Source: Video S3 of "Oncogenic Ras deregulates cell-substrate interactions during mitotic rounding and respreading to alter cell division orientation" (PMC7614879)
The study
The authors use MCF10A, a non-transformed human epithelial cell line, carrying a tamoxifen-inducible HRas V12 (ER-HRas V12). Adding 4-OH-tamoxifen (4-OHT) switches Ras on; ethanol is the control. They film dividing cells singly, in flat monolayers and in 3D spheroids.

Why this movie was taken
It belongs to the 3D part. A small spheroid grown on Matrigel is filmed live after ethanol or 4-OHT was added. The file has no descriptive caption; from the order of the two spheroid videos this is probably the ethanol control, but that is not certain. Green is tubulin-GFP (microtubules, including the mitotic spindle); red is SiR-DNA (DNA). Spinning-disc confocal, 20x air objective, one frame every 5 min; probably a single confocal plane, as in the matching figure. The printed clock runs from 0 to 295 min over 60 frames; how its zero relates to drug addition is not stated. There is a scale bar, probably 20 µm as in the matching figure.

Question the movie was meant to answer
When cells in the spheroid divide, how are the divisions oriented relative to the line from spheroid centre to edge, and what shape does the spheroid have over time?

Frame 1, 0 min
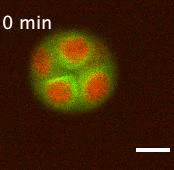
This is a small ball of MCF10A breast epithelial cells, held together by cell-cell adhesion and surrounded by Matrigel, whose basement-membrane proteins engage integrins on the cells' outer surfaces. In other epithelia, cortical cues capture astral microtubules and pull the spindle into line. A spindle lying parallel to the surface keeps both daughters in the outer layer, whereas one along the centre-to-edge line pushes a daughter inward or outward. Active HRas V12 could disturb this through cell adhesion, cortical stiffness or mitotic rounding. This spheroid is probably the ethanol control, so it would show orientation and shape without induced Ras.

At the start, every cell clearly in the plane is in interphase. SiR-DNA fills four smooth, uncondensed nuclei, and a faint haze between two of them probably marks a fifth cell out of focus. Tubulin-GFP is excluded from the nuclei and forms a cytoplasmic network, with no spindle. The nuclei sit near the periphery, while microtubules are densest on their inward sides, most strongly in one cell, hinting at a shared inside-outside polarity. The dim centre is probably where cells meet; no open lumen is evident. The outline is smooth and nearly round, about 50 µm across if the bar is 20 µm, suggesting cohesive cells under even surface tension.

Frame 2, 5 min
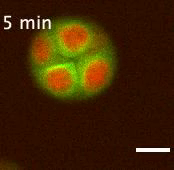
All the cells in the plane stay in interphase, and the spheroid holds its architecture. The four nuclei remain smooth and uncondensed and keep the same neighbours and spacing, while tubulin-GFP still forms a cytoplasmic network with no spindle. The whole ball is displaced by roughly 8 µm (if the bar is 20 µm) without turning or deforming, and a second object enters the field at the same time, so this is most likely a stage or sample shift rather than migration. MCF10A spheroids in other work can rotate within their matrix, but no rotation shows over these 5 min.

The dense microtubule band on the inward side of one cell's nucleus persists, making it a real feature of that cell, probably a bundled or centrosome-linked array. It looks slightly sharper, but a small focus change could explain that. With no division under way, there is still no orientation to read; the round outline simply shows that adhesion and surface tension remain balanced.

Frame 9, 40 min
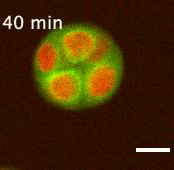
The cells all stay in interphase, and the spheroid keeps its arrangement while a different optical slice of it gradually comes into view. Between two of the original nuclei, the faint SiR-DNA haze has become a distinct narrow nucleus, confirming the suspected fifth cell, and the nucleus on the opposite flank also grows brighter. This is not a birth, because no cell condensed its chromosomes or built a spindle.

Meanwhile, two other nuclei take on more tubulin-GFP haze, and the dense inward microtubule band in one of those cells softens into a more even ring. Envelope breakdown would also let tubulin into the nuclear space, but their DNA stays smooth and their borders persist, so the plane is probably grazing cytoplasm above or below them. Slow focus drift explains this most simply; slight tilting of the spheroid is possible. The band's softening therefore need not mean microtubule remodelling. The outline remains round, with no division axis to read.

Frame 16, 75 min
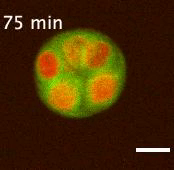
The cells remain in interphase, and the spheroid is probably still being sampled at a gradually changing depth, or tilting slightly. The fifth cell's nucleus widens steadily as more of it enters the plane. Its neighbour's SiR-DNA dims, while a tubulin-rich cleft opens from its inward side and separates part of the signal, which now abuts the fifth nucleus. This resembles a split but is not mitosis: the DNA never condenses into a plate and no spindle forms. A lobed nucleus leaving focus, or overlapping nuclei, fits better. A faint inward DNA patch may mark another cell at a different depth.

In the cell with the dense microtubule band, the nucleus comes to lie about 2 µm farther outward (if the bar is 20 µm), and the band spreads into diffuse tubulin-GFP. Microtubule motors could reposition a nucleus this slowly, but slicing a tilted nucleus could look the same. The nearly round, similarly sized outline shows that overall cohesion holds.

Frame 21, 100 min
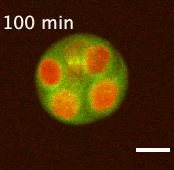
The cells show no definite entry into mitosis, but one cell on the outer side now concentrates microtubules just inward of its fading nucleus. Until about 90 min the tubulin-GFP there was mostly a cleft beside the nucleus. It then shifts inward, and by 100 min it forms a short, bright band between the dim outer nucleus and the inner DNA patch, which is now better defined. This is probably a centrosome-linked array or cytoplasm between two nuclei at different depths, entering the plane as the section changes. An early mitotic array is possible, since centrosomes nucleate more microtubules before division, but no condensed chromosomes or paired poles are visible, so the band cannot be read as a spindle axis.

The adjoining fifth nucleus and the DNA abutting it now share one oval outline with a brighter outer part, favouring overlapping nuclei or an unevenly sliced single nucleus. The other three nuclei stay smooth and keep their places, and the spheroid remains round and similar in size, so its cohesion is intact.

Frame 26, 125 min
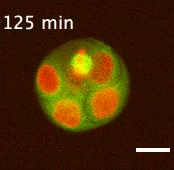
One outer-layer cell has now entered mitosis, so the early mitotic array I thought merely possible at 100 min becomes the better reading. At 105 min its microtubules form two weak patches side by side, possibly separating centrosomes. By 110 min they have become a bright arc beside compact SiR-DNA, and by 125 min a dense spindle-like mass about 12 µm across (if the bar is 20 µm). The dimmer cytoplasm toward the surface fits tubulin moving from the interphase network into the spindle. CDK1 activity probably drives this switch, as in other cells.

Chromosomes are probably still congressing or just aligned. At 125 min tubulin is purest on the two lateral sides, while DNA overlaps the middle and protrudes outward and perhaps inward. This suggests a roughly radial plate and a spindle parallel to the surface, but a tilted or end-on spindle, or another nucleus beneath, could mimic it. No anaphase is visible. The other cells stay in interphase; the spheroid remains cohesive, with one flank slightly flatter.

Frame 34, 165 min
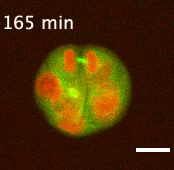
The outer-layer cell completes chromosome segregation and divides parallel to the spheroid surface, confirming the tentative reading at 125 min. At 130 min its bright spindle crosses a radial chromosome plate. By 140 min the sister chromosome sets stand about 9 µm apart (if the bar is 20 µm), with midzone microtubules between them; they reach roughly 14 µm by 150 min, then hold. Spindle elongation, probably with cortical pulling, would drive this fast phase.

The cortex furrows from the outer surface by 145–150 min, probably through RhoA-driven actomyosin, and squeezes the midzone into a thin intercellular bridge. Both daughters stay in the outer layer, with chromatin still compact and cytoplasmic tubulin recovering. The bridge persists, so abscission is not shown. The surface notch becomes shallower as the spheroid stays cohesive.

The sampled depth probably jumps between 125 and 130 min: the fifth nucleus fades, and on the opposite flank a pale inner nucleus appears beside a peripheral one without any division. At 165 min a separate tubulin focus appears close to that pale inner nucleus. It could be another early mitotic array, but a focus change is possible.

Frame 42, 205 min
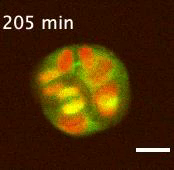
Mitosis has spread to neighbouring cells, confirming the inner tubulin focus at 165 min as an early mitotic array. By 175 min that inner cell and an outer-layer neighbour have each gathered spindle microtubules around condensed chromosomes while their surrounding cytoplasm loses tubulin-GFP. Both still hold metaphase-like chromosomes at 200 min, then by 205 min both have separated sister sets by roughly 8–10 µm. Such synchrony may reflect shared ancestry, or chance; each cell's spindle checkpoint normally releases anaphase independently.

The outer cell's plate lies nearly 30° off the radial line at 185–195 min, and its anaphase axis is tilted to match. This division is therefore closer to parallel with the surface than to radial, but less exactly so than the first, whose plate was within about 10° of radial. The inner spindle looks rounder, probably tilted in depth; its anaphase axis is similar, but it lies only about 10 µm from the centre, where radial direction is poorly defined. A further cell, on the opposite flank, enters mitosis between 190 and 200 min, its axis still unclear.

The first daughters' chromatin broadens as their nuclei probably reform. Their bridge dims and lies nearer the nuclei's inner ends, while the surface notch closes and the spheroid stays compact.

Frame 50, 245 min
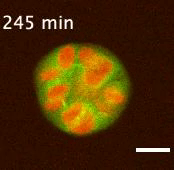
The two dividing neighbours finish separating and begin returning to interphase, while the cell on the opposite flank exits mitosis. In the inner cell, midzone microtubules fill the gap between the sister sets at 210 min and are squeezed into a short bright bridge by 215 min, as expected of a closing furrow. That bridge thins by 245 min, but abscission cannot be confirmed. Tubulin caps form on the far sides of two nuclei flanking the bridge, where the spindle poles would have been, so these are probably the inner cell's daughters. One overlaps the outer cell's nearer daughter, which would then lie closer to the surface; their chromatin merges at 210 min, so identities remain uncertain. The first division's bridge persists as a small tubulin spot, about 95 min after furrowing.

The cell on the opposite flank keeps chromosomes around off-centre spindle tubulin until about 220 min, suggesting a spindle viewed nearly end-on. This signal disperses by 230 min. At 240 min two chromatin masses flank a tubulin spot, probably the midbody; their in-plane axis is closer to parallel with the surface than to radial, with likely depth tilt.

The spheroid is most distorted at 215 min, when the dividing flank juts out and the outline is about 9% longer than wide. It rounds up again by 235–245 min, as the daughters probably respread and adhesion and surface tension even out the outline.

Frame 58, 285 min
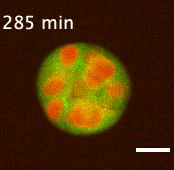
The recently dividing cells settle back into interphase, and no new division begins. On the flank that was angular during mitosis, the two closely apposed young nuclei lose their flattened shapes, becoming smooth ovals. Their centres move from about 9 to 13 µm apart (if the bar is 20 µm), mostly after 260 min. They are probably not sisters: one seems to come from the inner division and one from its outer neighbour. Tubulin-GFP fills the gap, so both cells are probably respreading as interphase microtubules and adhesions re-form. Both nuclei lie in the outer layer, so the inner division may be adding a cell to the periphery.

A third nucleus beside them fades by 270 min, as does the dimmer nucleus on the opposite flank, probably leaving the plane through tilt or focus change rather than dying: no fragments appear.

The inner cell's other daughter and a neighbour that stayed in interphase lose the bright tubulin streak between them by 260 min and form a horseshoe of SiR-DNA around an inward tubulin-rich wedge. These two are not sisters, so overlap or close packing explains the shape better than failed cytokinesis. Small tubulin spots still mark the first and the inner division's bridges until about 275 min, two hours after the first furrow, as lingering bridges or midbody remnants. The spheroid ends this interval nearly circular and little changed in size, having absorbed its divisions without losing cohesion.

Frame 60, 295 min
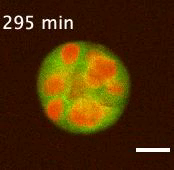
The cells remain in interphase and the spheroid keeps its organisation to the end: no chromosomes condense, no spindle forms, and the two young nuclei on the formerly angular flank stay in the outer layer. In the horseshoe-shaped group, SiR-DNA becomes more even across the inward wedge while the outer lobes lose contrast. That favours nuclei overlapping at different depths; the two lobes trace back to a dividing cell's daughter and a neighbour that did not divide, so they do not look like one binucleate cell. On the opposite side, a small peripheral nucleus narrows to a thin oval, probably because it is leaving the plane; it shows no fragmentation.

The outline is still nearly circular, so adhesion and surface tension have accommodated four visible mitoses with only local, temporary distortion. The first outer-layer division ran parallel to the surface; the second ran closer to parallel than to radial, with a tilt of nearly 30°, and the last cell's was probably similar. The inner division's centre-to-edge angle stays uncertain. This pattern fits the probable ethanol control, but so few divisions cannot establish the treatment.

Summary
This cohesive ball of MCF10A cells divides internally while keeping its tissue form. Cell-cell adhesion and, probably, integrin contact with Matrigel hold it together. Until about 100 min no cell clearly enters mitosis; the extra nuclei that appear reflect a changing optical plane. From 105 to 125 min an outer-layer cell gathers its microtubules into a spindle. It separates its chromosomes by 140 min and furrows by 145–150 min, leaving a microtubule bridge.

An inner cell and an outer neighbour have gathered spindles by 175 min and both reach anaphase by 205 min. A further cell enters mitosis at about 190–200 min and has two chromatin masses by 240 min, making four mitoses. From 245 to 295 min young nuclei round up and spread apart as interphase microtubules refill the cytoplasm. The outline distorts locally during division, then recovers, probably through cortical tension and adhesion.

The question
The movie answers this partly. The outer-layer divisions run closer to parallel with the surface than along the centre-to-edge line. The first is clearest: its plate is within about 10° of radial at 120–135 min, and its sister sets separate almost at right angles to the radius at 140–150 min. The outer neighbour is tilted by nearly 30° from that ideal. The last cell's in-plane axis is also closer to parallel (240 min) but tilted in depth. The inner division cannot be scored reliably, because radial direction is poorly defined about 10 µm from the centre.

The shape is answered more clearly in this plane: nearly round throughout, with a brief furrow notch at 145–165 min and its greatest distortion at 215 min, when it is about 9% longer than wide; it is round again by 235–245 min. The paper's other spheroid movie becomes lobed and longer, about 1.2–1.3 times its width, with an outer division close to the radius. That contrast supports this one being the ethanol control, but one spheroid each cannot prove it.

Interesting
Furrowing is asymmetric in the first division: the cortex ingresses from the outer surface, and the bridge ends toward the nuclei's inner ends. A tubulin spot remains there until about 275 min, two hours after furrowing. In other epithelia, the midbody organises the site where a lumen starts (PMC4976216). I am fairly sure of the bridge's position and unsure of its role. Imaging midbody, podocalyxin and ZO-1 markers in 3D would test it.

Mitoses cluster: after 100 min without a clear division, four cells divide, two reaching anaphase by the same frame. Shared ancestry, local signalling or chance could explain this. The timing is clear, but the sample is small. Lineage tracking with a FUCCI cell-cycle reporter across many spheroids would distinguish these.

The inner division's daughters both seem to lie near the periphery by 285 min, although the dividing cell sat only about 10 µm from the centre. Inner cells may therefore join the outer layer after dividing. Confidence is low, because chromatin overlaps at 210 min and the plane shifts; volumetric imaging with a membrane marker would follow each daughter and show whether packing tightens as nuclei multiply.

